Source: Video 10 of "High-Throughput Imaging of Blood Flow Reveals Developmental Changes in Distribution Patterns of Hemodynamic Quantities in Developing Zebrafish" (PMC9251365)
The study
The authors film fluorescent red blood cells in anaesthetised zebrafish mounted in agarose, 2 to 6 days post-fertilization (dpf), and estimate flow speed, vessel diameter, hematocrit (the red cell fraction of blood) and wall shear stress in trunk vessels.

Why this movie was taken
It belongs to a validation set of seven 2 dpf fish, used to check hematocrit and diameter measurements made from the red cell signal alone. This is fish M3, injected with 1 nl of 0.1 mM gata1 morpholino, used to obtain fish with varying hematocrit; other fish received control morpholino. Tg(gata1:dsRed) labels red blood cells (red); Tg(kdrl:EGFP) labels endothelial cells lining the vessels (green). Single panel, mid-trunk to tail, 80x magnification. The vessels studied are the dorsal aorta/caudal artery, cardinal/caudal vein, intersegmental vessels and dorsal longitudinal anastomotic vessel. Recorded at 100 frames per second for 2000 frames; the file may hold only part of this. A small clock is printed at top left, hard to read. No scale bar.

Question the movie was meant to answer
How many red blood cells circulate in the different trunk and tail vessels of this fish, and how do they move?

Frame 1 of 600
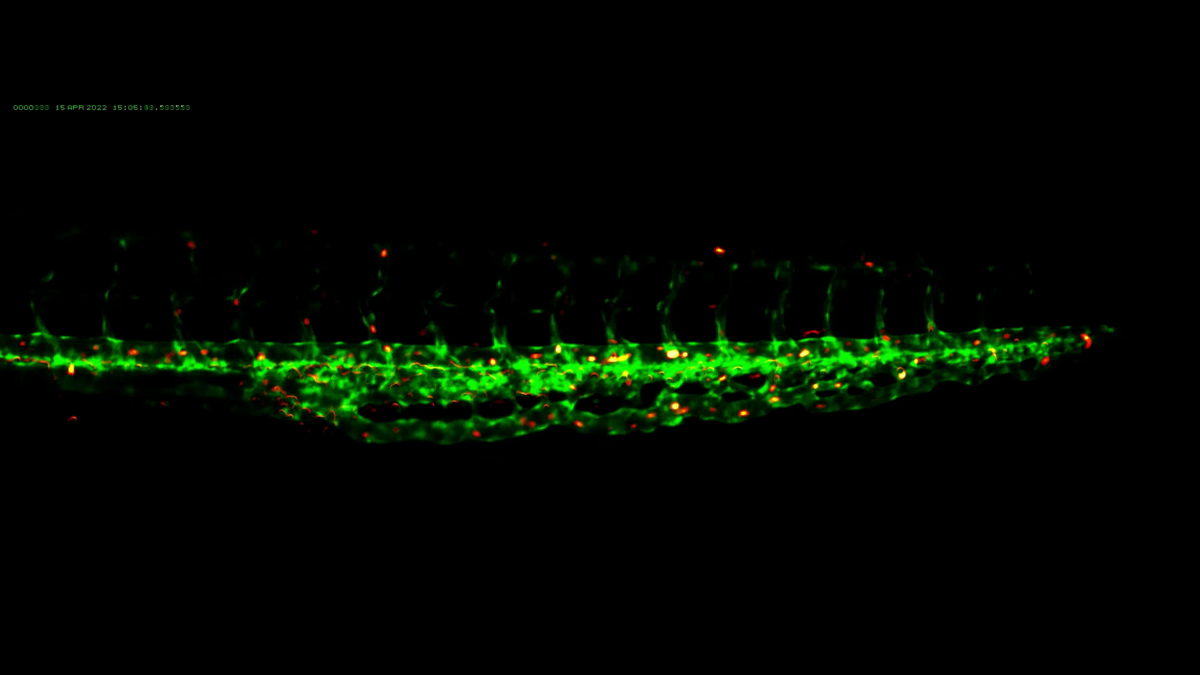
Blood from the heart runs tailward in the dorsal aorta and its caudal continuation, turns near the tail tip, and normally returns through the caudal vein plexus and cardinal vein. Side branches, the intersegmental vessels, climb between the somites to the dorsal longitudinal anastomotic vessel; at this age many still carry arterial blood, while others are becoming venous. Gata1 drives erythroid differentiation, so its partial knockdown should thin the red cell population and test whether hematocrit can be read from dsRed alone.

This fish already has a patterned vascular tree: kdrl:EGFP outlines the axial vessels, regularly spaced intersegmental vessels and a ventral plexus perforated by avascular islands. Its red cells appear sparse, with single dsRed-positive cells separated by long cell-free stretches in the aorta and only a cell or two, or none, in most intersegmental vessels. Cells at the dorsal ends of some branches and at the tail tip suggest the lumens are open that far, though one frame cannot show flow. Because the reporter uses the gata1 promoter, weakly labelled cells could be missed. Thin, wavy dsRed lines below the aorta and near the end of the yolk extension do not look like round cells; whether they move will help identify them.

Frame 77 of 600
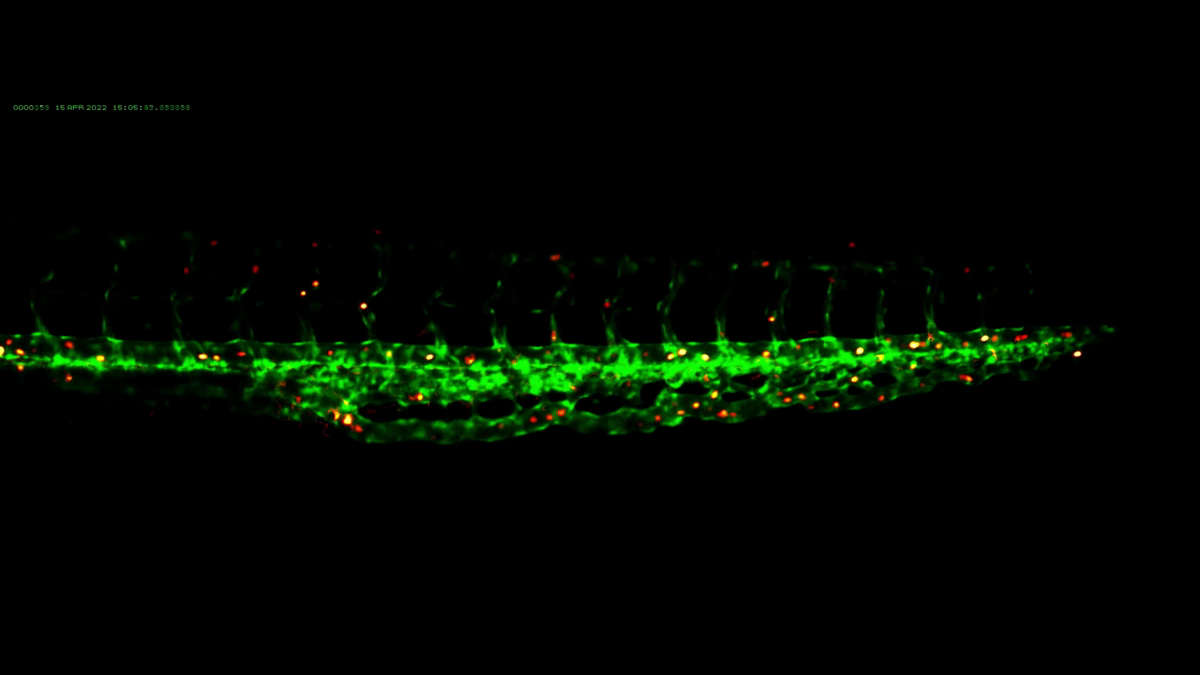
Red cells are circulating through the whole loop: they run tailward in the aorta and caudal artery, round the tail turn and return headward through the ventral plexus. They advance in surges that recur about every ten frames. The printed clock gains a second every 30 frames, so the heart beats about three times a second, close to the 162 beats per minute of wild-type 2 dpf fish in another study [PMC10721208]. Single cells also pass along the intersegmental and dorsal anastomotic vessels, so these thin branches are perfused, but only by the occasional cell. In one mid-tail branch a red cell enters the arterial mouth early and then barely moves, while another climbs the same branch position, probably in the vessel of the opposite side. The kdrl:EGFP picture is the same still image in every frame, so it cannot show wall movement.

The wavy dsRed lines are probably not cells. They flicker at fixed places along vessel edges without a heartbeat rhythm, so small shifts of the specimen or camera are likelier than circulating blood or the pulse; counting them would inflate hematocrit. Rounded cells gather near the end of the yolk extension at the end, where plexus channels probably converge toward the cardinal vein.

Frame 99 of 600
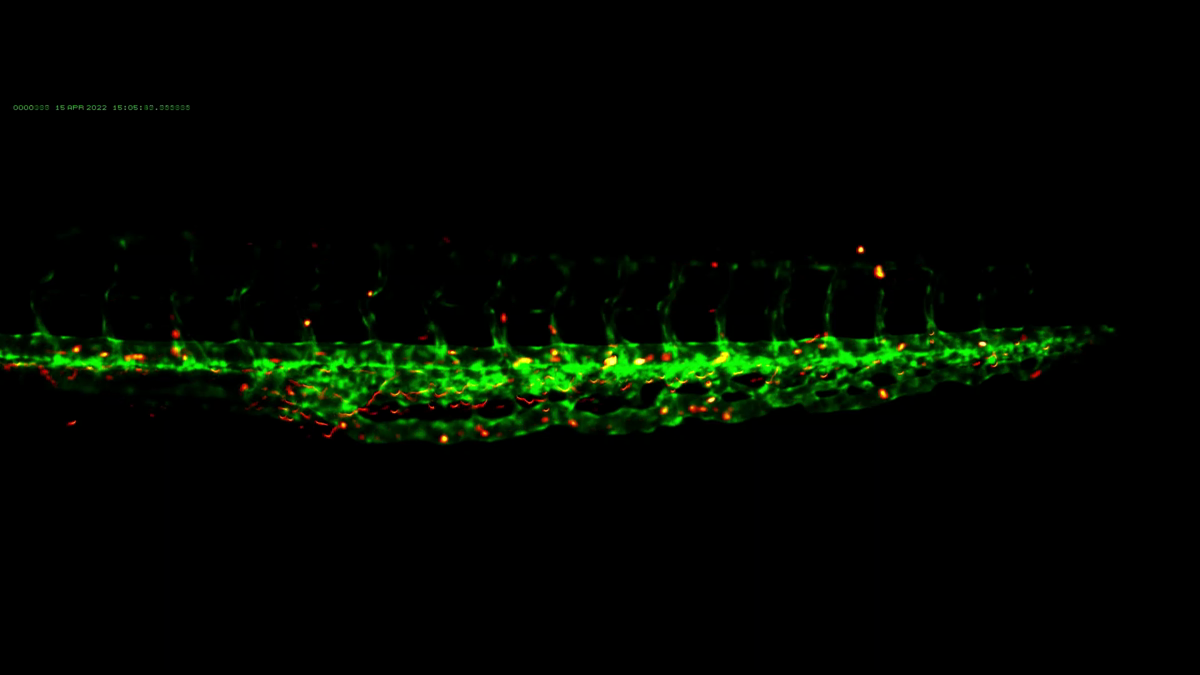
Blood is taking opposite routes in different intersegmental vessels, so each can now be given a flow direction. In a branch near the tail, one red cell climbs from mid-height, enters the dorsal anastomotic vessel and slows there, while a second cell climbs behind it: arterial supply. In a branch position above the end of the yolk extension, single cells step down toward the axial vessels, showing venous drainage. The anastomotic vessel probably links the two, and the slowing may reflect the bend and low driving pressure there.

The rounded cells gathered by the end of the yolk extension have dispersed, so they were passing through rather than lodged.

The wavy dsRed lines return several times along plexus and vein edges without travelling like cells, and they come and go whether aortic cells are slow or fast. This keeps them out of the cell count and again argues against a simple link to the pulse.

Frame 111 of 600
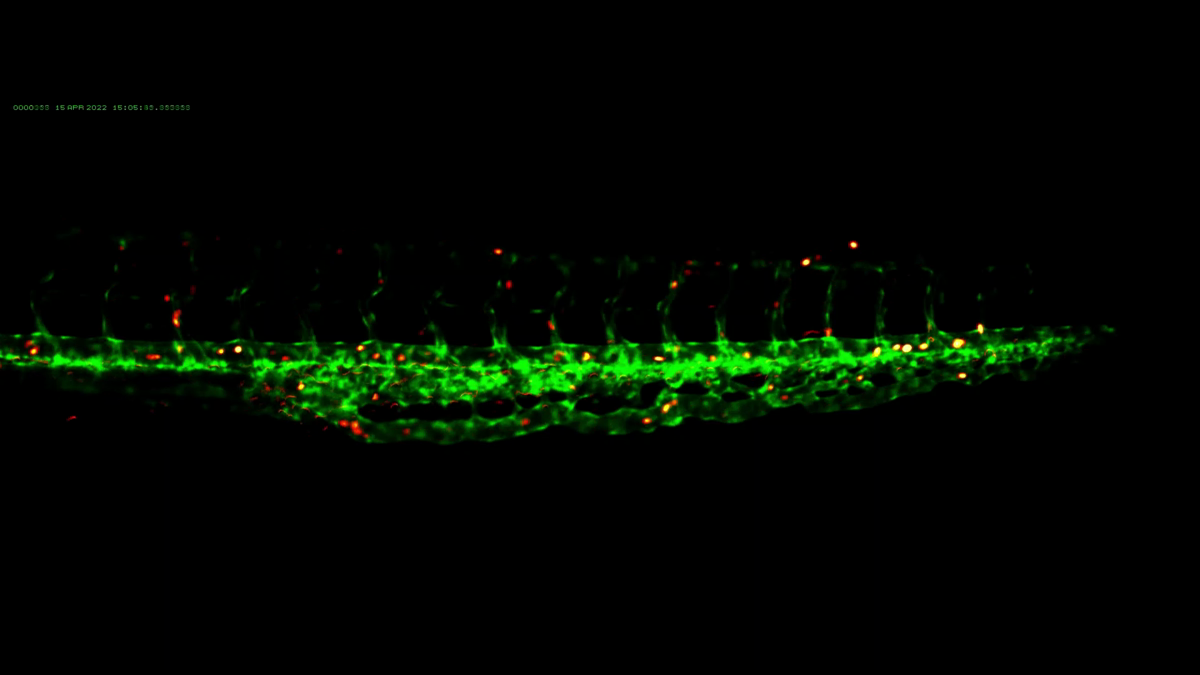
The heartbeat is now readable in individual cells. In the caudal artery, red cells creep tailward through the slow phase, then lengthen their steps several-fold as the next pulse begins; near the tail the beat-averaged swing is about six-fold. In the dorsal anastomotic vessel, two cells drift toward the head, slow or nearly stop, then move on about 0.1 s after the aortic acceleration. The pause noted earlier was therefore probably diastolic, rather than caused by the bend. In the ventral plexus, cells travel headward and slow less than arterial cells do, as expected if vessel compliance and resistance damp the pulse before blood returns.

In one branch position near the tail, one cell descends while another climbs past it. These are probably left and right intersegmental vessels superimposed, one venous and one arterial, so counting red cells per branch here may mix two vessels.

The wavy lines flicker through the slow phase and the surge alike, so they do not report the pulse.

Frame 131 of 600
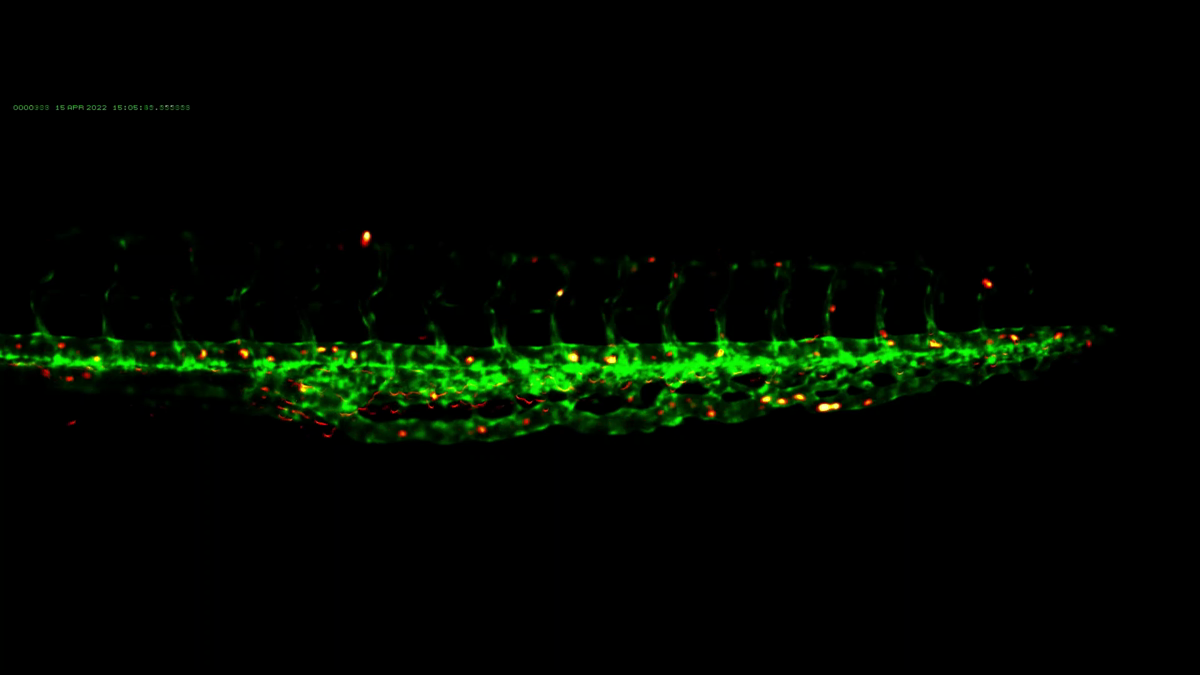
Blood can now be traced through the turn from artery to vein. A loose train of red cells speeds up along the caudal artery, rounds the tail tip and returns headward through the ventral plexus, so the artery drains straight into the vein there.

One cell at the mouth of the last intersegmental vessel shows how the pulse feeds a side branch: it barely advances, jumps to mid-height, creeps, then jumps again. The first jump coincides with the arterial surge and the second with a longer step by the train in the plexus. The earlier steady venous pace therefore does not hold near the tail, where the pulse probably crosses the short turn with little damping.

Above the yolk extension's end, two cells climb one branch together, marking it as arterial. Further headward, a pair climbs and two cells then descend at the same branch position, perhaps the same pair in an overlapping venous vessel. Cells travelling in clusters make brief hematocrit counts uneven.

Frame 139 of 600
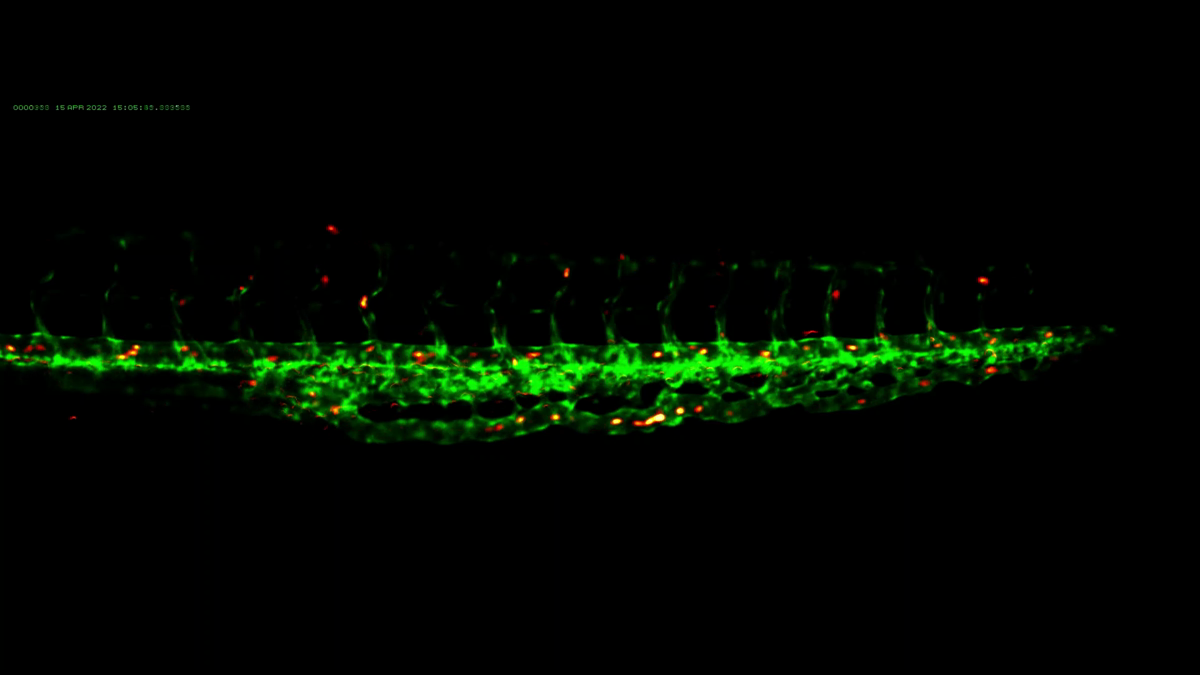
The trunk network is draining through venous intersegmental vessels, now seen directly: near mid-tail, one red cell leaves the dorsal anastomotic vessel and descends its branch to the axial vessels within eight frames, and another steps down the branch above the anterior plexus. This firms up the earlier venous assignment. Between these branches, a group that has just climbed an arterial branch reaches the anastomotic vessel, spreads out and drifts headward in ever shorter steps toward the anterior drain. Supply and drainage are therefore linked through this short stretch of anastomotic vessel.

The phases separate the vessels. Caudal artery cells slow to a crawl and then surge several-fold, when a cell at a more anterior branch mouth jumps to mid-height. Through the slow phase the descending cell keeps a fairly even pace, and the ventral plexus train slows but still outpaces the arterial cells, about threefold on average over many beats. Elastic vessels discharging stored blood would produce this.

Near mid-tail, the red cell that waited at an arterial branch mouth since the first interval is now climbing, slowly, toward the top.

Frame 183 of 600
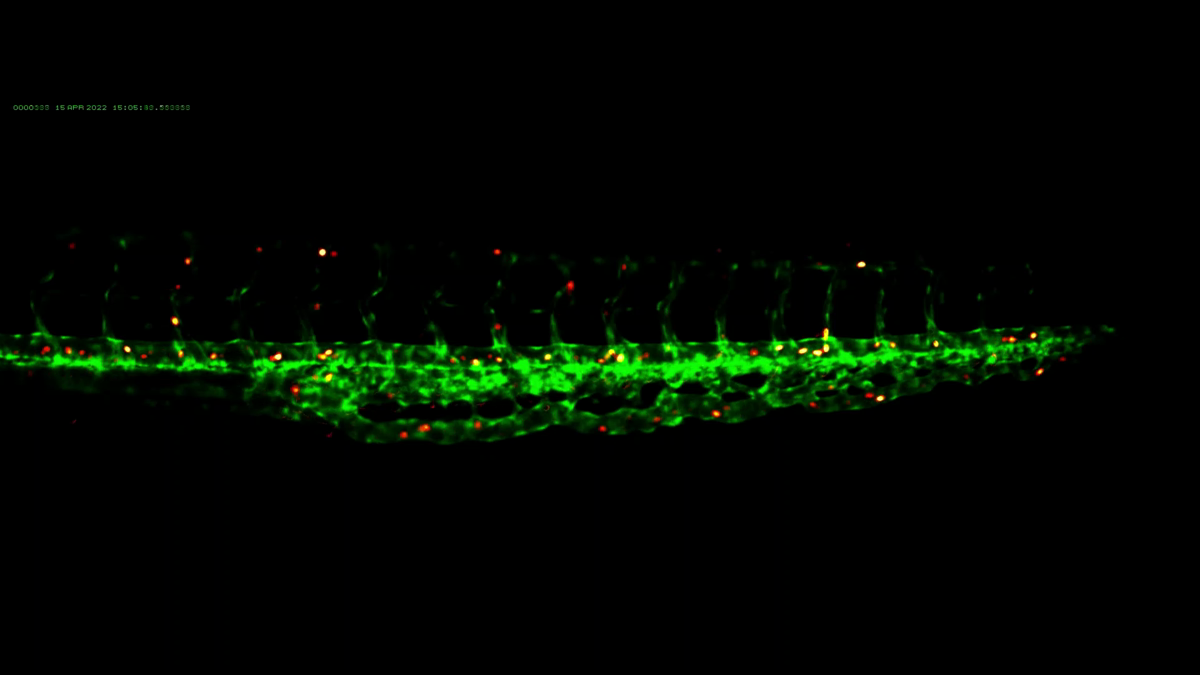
Flow in the dorsal anastomotic vessel pauses where its feeding and draining branches meet. Above the anterior plexus, a bright red cell drifts headward to a branch junction and stays there for more than a second, nearly four heartbeats, before it starts down an intersegmental vessel in the last few frames. Fainter cells descend at the same branch position meanwhile, probably in the opposite side's vessel, so one side waits while the other drains. Just tailward, successive cells climb another branch, so an arterial branch probably supplies this drain.

Near the tail, a cell that has climbed its branch also stalls at the top for about two beats, then glides headward past more than one somite. Above mid-tail another creeps tailward along the anastomotic vessel and turns down a venous branch, so cells in this vessel move toward the nearest drain in either direction. I earlier favoured a diastolic explanation for such pauses; pauses this long outlast diastole, so weak or balanced pressures at the junctions probably contribute.

The dense train in the ventral plexus has quickly moved headward, leaving it much sparser before scattered cells follow. Brief hematocrit counts here would therefore depend strongly on when they are taken.

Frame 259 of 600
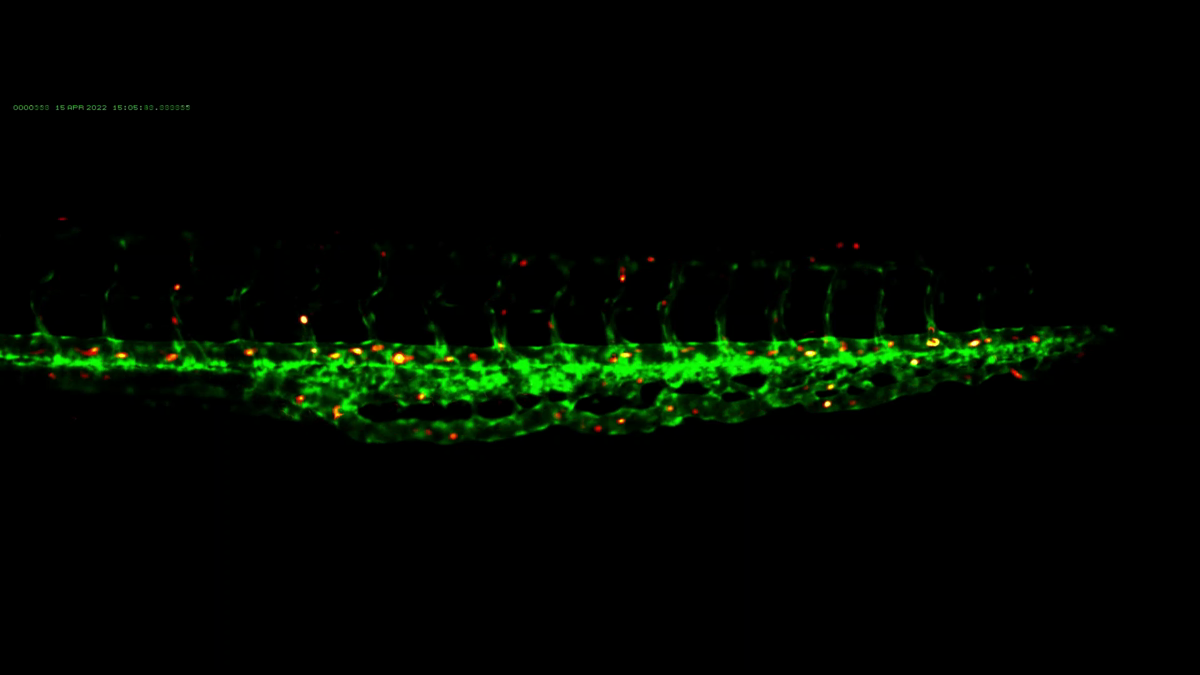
A venous intersegmental vessel above the anterior plexus has stopped draining. A bright red cell drops from the dorsal junction to low in the branch, shifts slightly, then holds the same spot for about two seconds, to the end of the interval, while aortic cells keep surging. Behind it, near the top of the branch, a fainter cell now sways back and forth with each heartbeat but makes little net progress. Blood in this branch therefore seems to be held up behind the lower cell, rather than that cell alone sticking while plasma and cells stream past. Early red cells are nearly as wide as these vessels, so it is probably wedged at a narrowing or adherent.

Several other cells come down beside the held cell and reappear below it within a few frames. They follow a slightly different path, so they are probably in the overlapping contralateral branch, which still drains.

The next branch with red cells tailward is arterial throughout: one cell climbs from mid-height to the top and leaves, and others follow it up. The stationary cell would count toward hematocrit without contributing to cell flow.

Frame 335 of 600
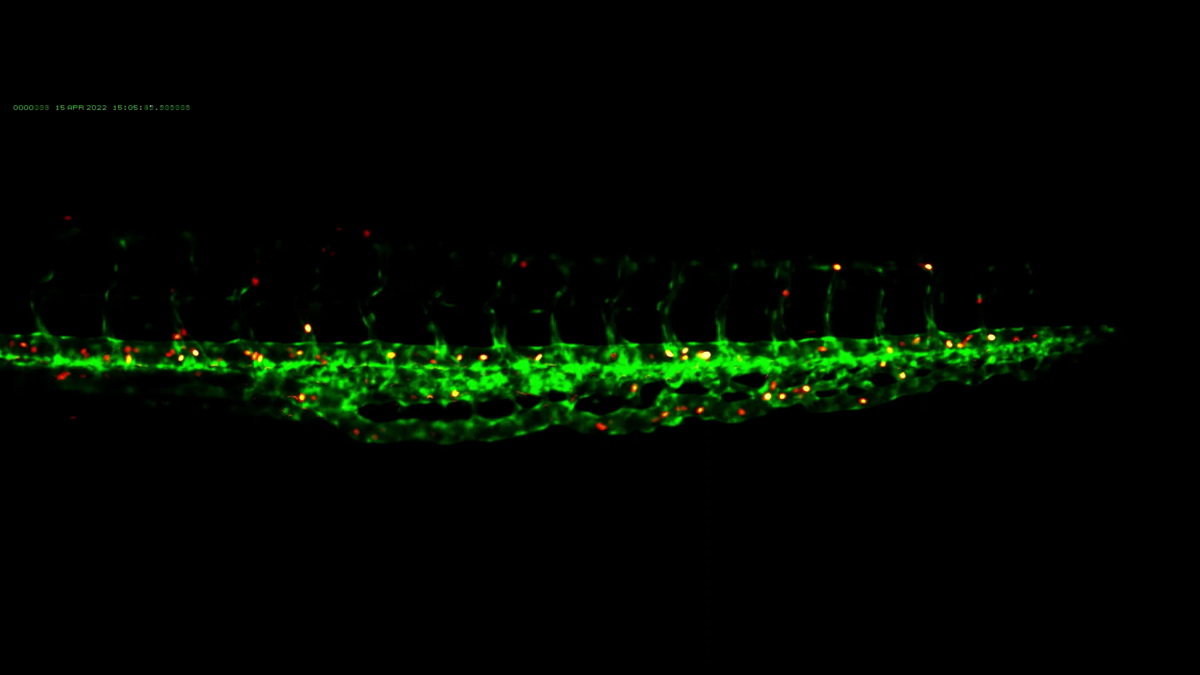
The held red cell above the anterior plexus is no longer fixed. It stays in place for most of the interval, then creeps about one cell length toward the axial vessels. A firm wedge or adhesion is therefore less likely than a tight fit or weak contact yielding to a small pressure drop. The fainter cell behind it still sways near the top of the branch, so blood there has hardly advanced, while more cells run down past the held one in what is probably the opposite side's vessel.

A second cell is stalled in a narrow plexus channel near the tail while neighbours change position. It then shifts a short way, elongated at one moment, as if squeezed, and stops again.

Well-fed branches contrast with these. Near the tail, one cell creeps at the mouth of an intersegmental vessel for two or three beats, then climbs to the anastomotic vessel, and a later cell pauses there and rises faster, marking the branch as arterial. The branch position just headward mainly drains, with cells stepping down. Closer to the tail tip, another cell climbs, slows, then moves headward in the anastomotic vessel as a follower rises behind it.

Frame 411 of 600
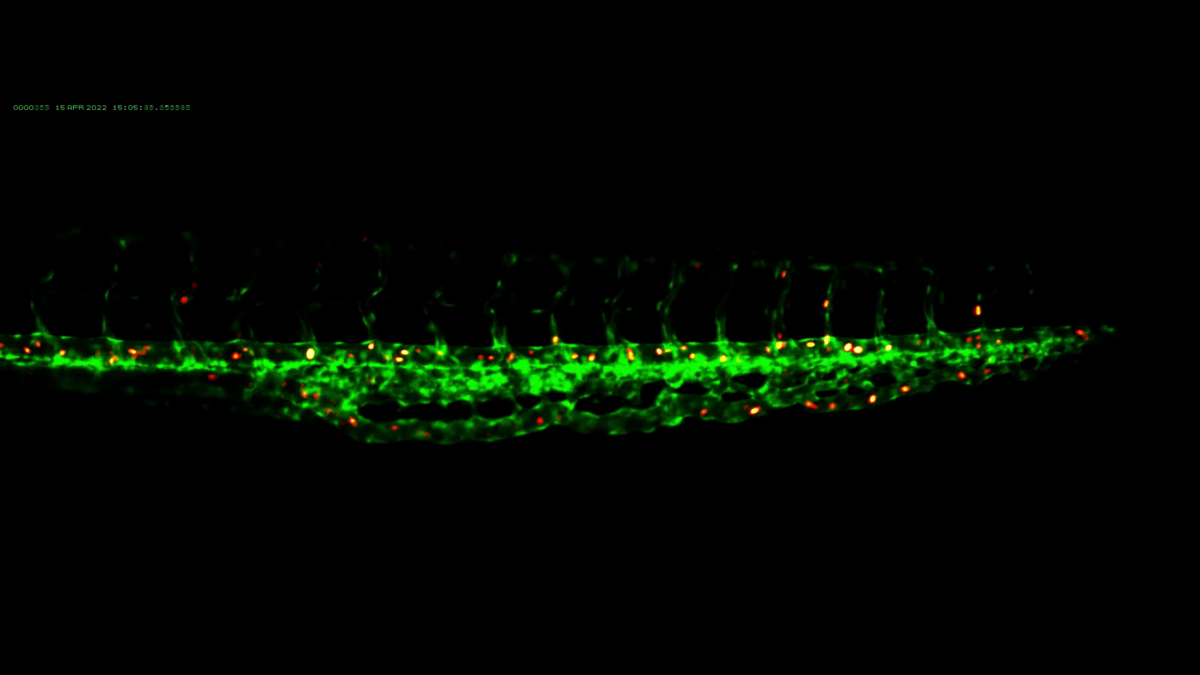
The red cell held above the anterior plexus is finally draining. It creeps down the branch, slows again and reaches the axial vessel band, while other cells pass beside it. It overlaps the aorta here, but is probably passing beside it toward the cardinal vein. The fainter cell behind it has edged down too, only slowly, and still sways with the heartbeat, as if it must wait for the lower cell to clear. Slow flow with a tight fit or weak wall contact now seems likelier than firm adhesion.

Near the tail, a complete local circuit is visible. Two cells with steady spacing appear to travel headward about two somites in the dorsal anastomotic vessel, then turn down one intersegmental vessel nearly together, confirming it as venous. Its immediate tailward neighbour is arterial: after a cell lingers at its mouth for more than a second, one appears at mid-height with another at the mouth. In the last branch that carries cells, a cell climbs, then nearly stalls.

A mid-tail branch holds three cells, then almost none by the next sampled moment. Hematocrit in such narrow vessels therefore needs averaging over many cell passages.

